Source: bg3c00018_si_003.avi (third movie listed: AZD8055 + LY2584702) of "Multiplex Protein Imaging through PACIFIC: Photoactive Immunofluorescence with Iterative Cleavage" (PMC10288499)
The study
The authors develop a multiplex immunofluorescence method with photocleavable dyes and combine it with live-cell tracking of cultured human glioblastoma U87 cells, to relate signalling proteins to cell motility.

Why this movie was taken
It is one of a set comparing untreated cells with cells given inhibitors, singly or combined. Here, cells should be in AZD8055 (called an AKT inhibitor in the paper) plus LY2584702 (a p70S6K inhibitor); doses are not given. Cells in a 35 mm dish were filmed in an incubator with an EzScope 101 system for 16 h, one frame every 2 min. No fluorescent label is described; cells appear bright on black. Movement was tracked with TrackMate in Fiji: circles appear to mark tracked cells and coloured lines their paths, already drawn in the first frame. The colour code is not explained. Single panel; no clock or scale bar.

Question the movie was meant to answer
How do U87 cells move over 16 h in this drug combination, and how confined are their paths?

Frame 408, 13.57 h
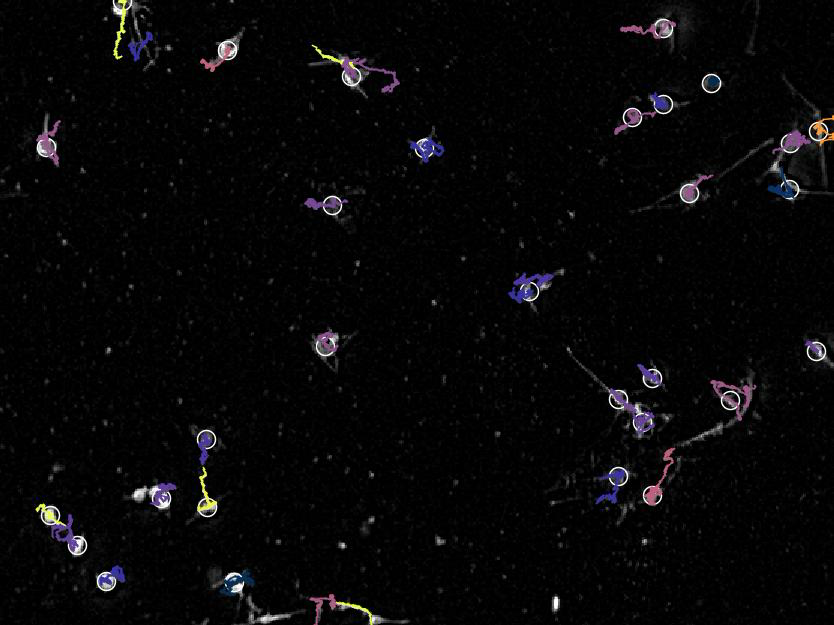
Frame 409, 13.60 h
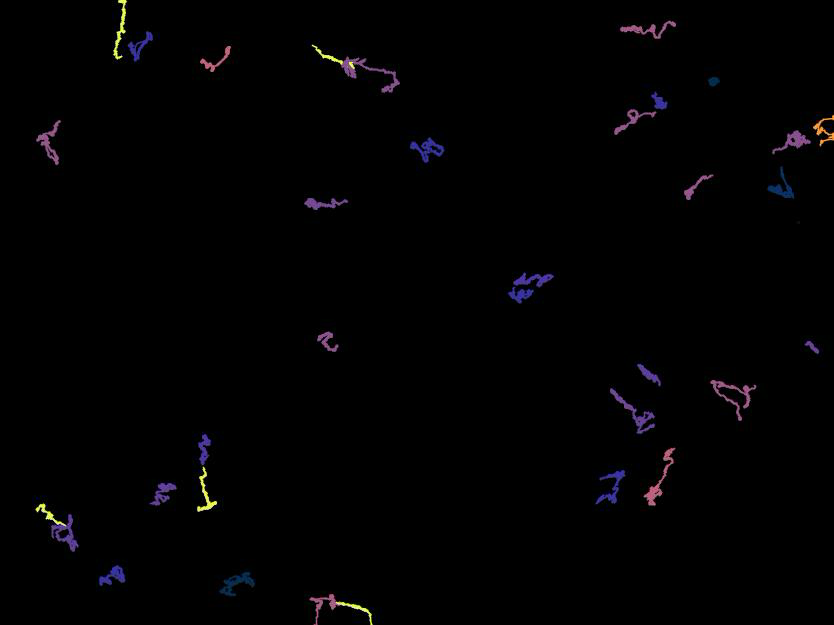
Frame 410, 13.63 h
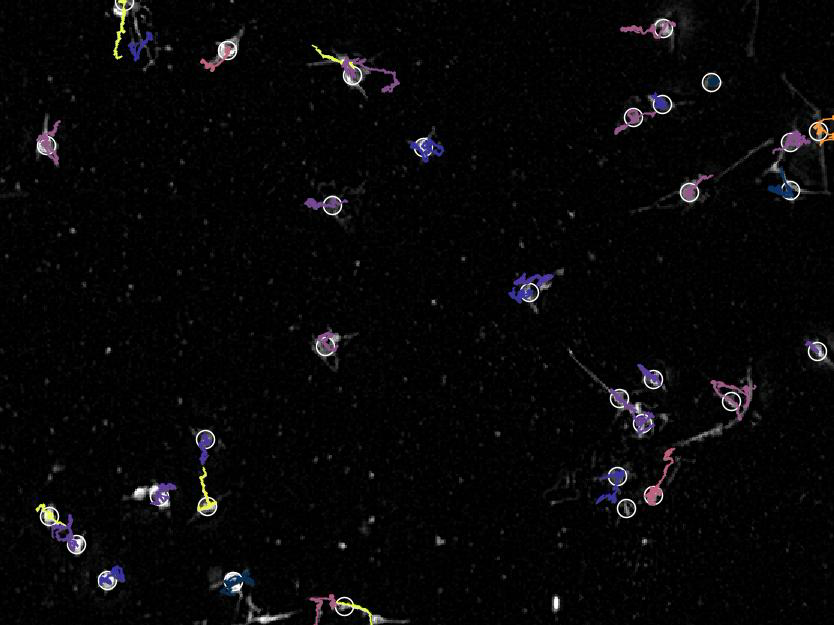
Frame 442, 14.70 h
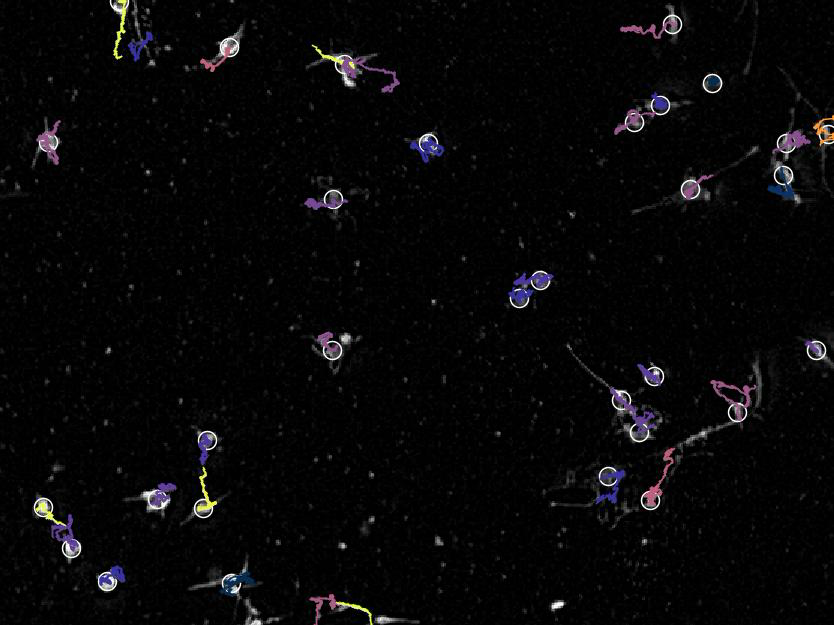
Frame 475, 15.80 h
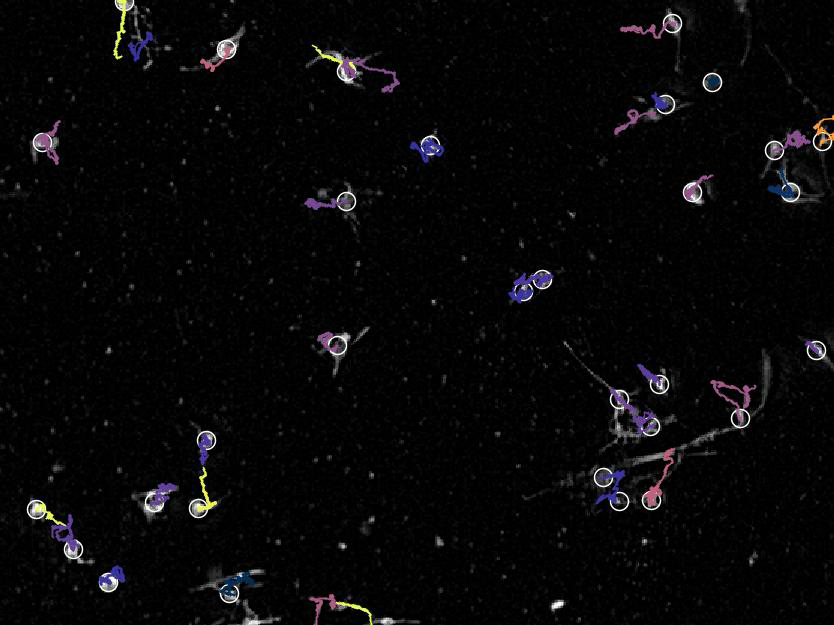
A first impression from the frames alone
The outer part of the band sweeps sideways like a cell edge while its bend stays by the looped-path cell. Seen: from 13.57 to 16.00 h the upturned stretch moves outward by roughly one circle width, slows, and ends broader, while the bend below stays beside the looped-path cell. The notes treat the band as a long process or tether. Inference: a line that translates broadside may be the free edge of a very thin, widely spread cell, curved between adhesions, with an interior too faint to see. The link or microtube idea would then be wrong, and body-centred circles would miss real edge advance. A tether swinging about its contact with the cell is the main alternative.

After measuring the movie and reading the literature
A cell's bright outer line bows outward sideways
In the last two and a half hours of one movie, the upturned end of one long bright line beside a brain-tumour cell bowed sideways by nearly one tracking-circle width while its bend stayed almost still, but the filtered images cannot show whether the line is the rim of a thin spread cell or a narrow arm.

A glioblastoma cell can push its margin forward while its body stays still, so a track centred on the body may miss real advance. The first reader proposed this for the upturned end of a long bright line beside the looped-path cell. The tests that would decide it, raw phase images or a membrane dye, are not available. What follows is one event in one movie.

The movement is real. From frame 408 to 479 the stretch shifts 16-18 px at several heights, against about 2 px at the bend; a tracking circle is about 18-20 px across. Most of the shift takes 84 minutes (frames 426-468), then stops. The line also brightens, widens and lengthens. Debris drifts half a pixel or less.

It does not swing like a hinged stick. Between frames 438 and 468 the middle moves 13.4 px, the upper end 8.3 and the bend 0.9. The line bows. That goes against a rigid tether, though a slack line anchored at both ends could bow too.

Whether it is a cell edge stays open. A faint fringe follows only its outer side. But glow around cells changes side with field position: 9 of 10 right-half cells glow to the right in this movie against 7 of 12 on the left, and movie 007 shows the same trend. Lighting is the likely reason, by inference; a dim line at top right lacks a clear fringe, which leaves the optical account incomplete. The concave side does not change after the sweep, but black clipping would hide a thin lamella. In movie 007 spread cell parts appear as bright outlines with black interiors, so an edge is possible.

Sideways motion is not special to this line. The top-right line, which looks like a thin process, shifts about 7-10 px over much of its length in the last hour. Earlier frames show the band growing from the cluster with a triangular tip that turns upward, and the looped cell's body reaches the bend by about frame 461. I favour an adherent process (50%) over a thin lamellar margin (35%) or a suspended tether (10%).

No matching sweep was noticed in five other movies, four of them only sampled. The passages, Figure 5 and Figures S25-S27 pages read report tracks, confinement ratio and protein clusters, not edges. Thin connections in U87 cells are described in PMC10931022. The result is ordinary.

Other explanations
A. Free edge of a thin spread cell (about 35%). For: motion greatest mid-stretch, smooth arc, broadening; movie 007 draws outlines with black interiors. Against: no closing contour on the concave side and no brightness or texture change there after the sweep, a weak null because the background is clipped to black. The one-sided fringe is not usable as edge proof: glow side depends on field position. Per cell, 9 of 10 right-half cells in the main movie glow to the right against 7 of 12 on the left; in 007, 4 of 10 against 2 of 13; Spearman 0.57 (p=0.006) and 0.61 (p=0.002) ('cells' are position clusters, possibly a few duplicates). This is an association, so lighting is likely, not proven. A strong early steep line also has a right-hand fringe, about 12-16 px out. Against the optical account: the fringe distance differs, and the dim top-right line shows none (grey 3 or less, about what scaling would give, so undecided).
B. Tether swinging rigidly about its cell contact (about 10%). Against: displacement does not grow towards the tip. A slack line bowing between anchored ends is not excluded.
C. Drift, overlay or compression artefact (under 5%). Against: stable debris, same motion at many rows. Overlay lines lie at x 738-756, rows 384-420, and were masked.

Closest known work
Nearest opened: PMC10931022 (passages), membrane connections in living U87 cells, formed by cell movement; nanotubes there must be under 1 um wide and above the substrate. Same cell line and kind of structure; differs in membrane dye and high resolution, and neither criterion can be tested here. What is left as new is only one measured sideways bowing of one line under this drug pair.
Abstract openings only, not opened: PMC10482382, crawling at convex and actin-cable pulling at concave fronts; PMC2535565, lamellipodium and lamellum advance with adhesions; PMC5478281, axon shafts zippering under tension. PMC5986140 was opened but the search words found nothing on edges.

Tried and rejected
One-sided fringe as proof of an edge: rejected as evidence. Change in texture or brightness inside the arc: none, uninformative because clipped. Rigid pivot: against, from row-by-row displacement. Sideways motion as specific to an edge: weakened by the second line. Circle detection at frame 361 picked another ring and was dropped. Pooled glow measurement failed on movie 001.

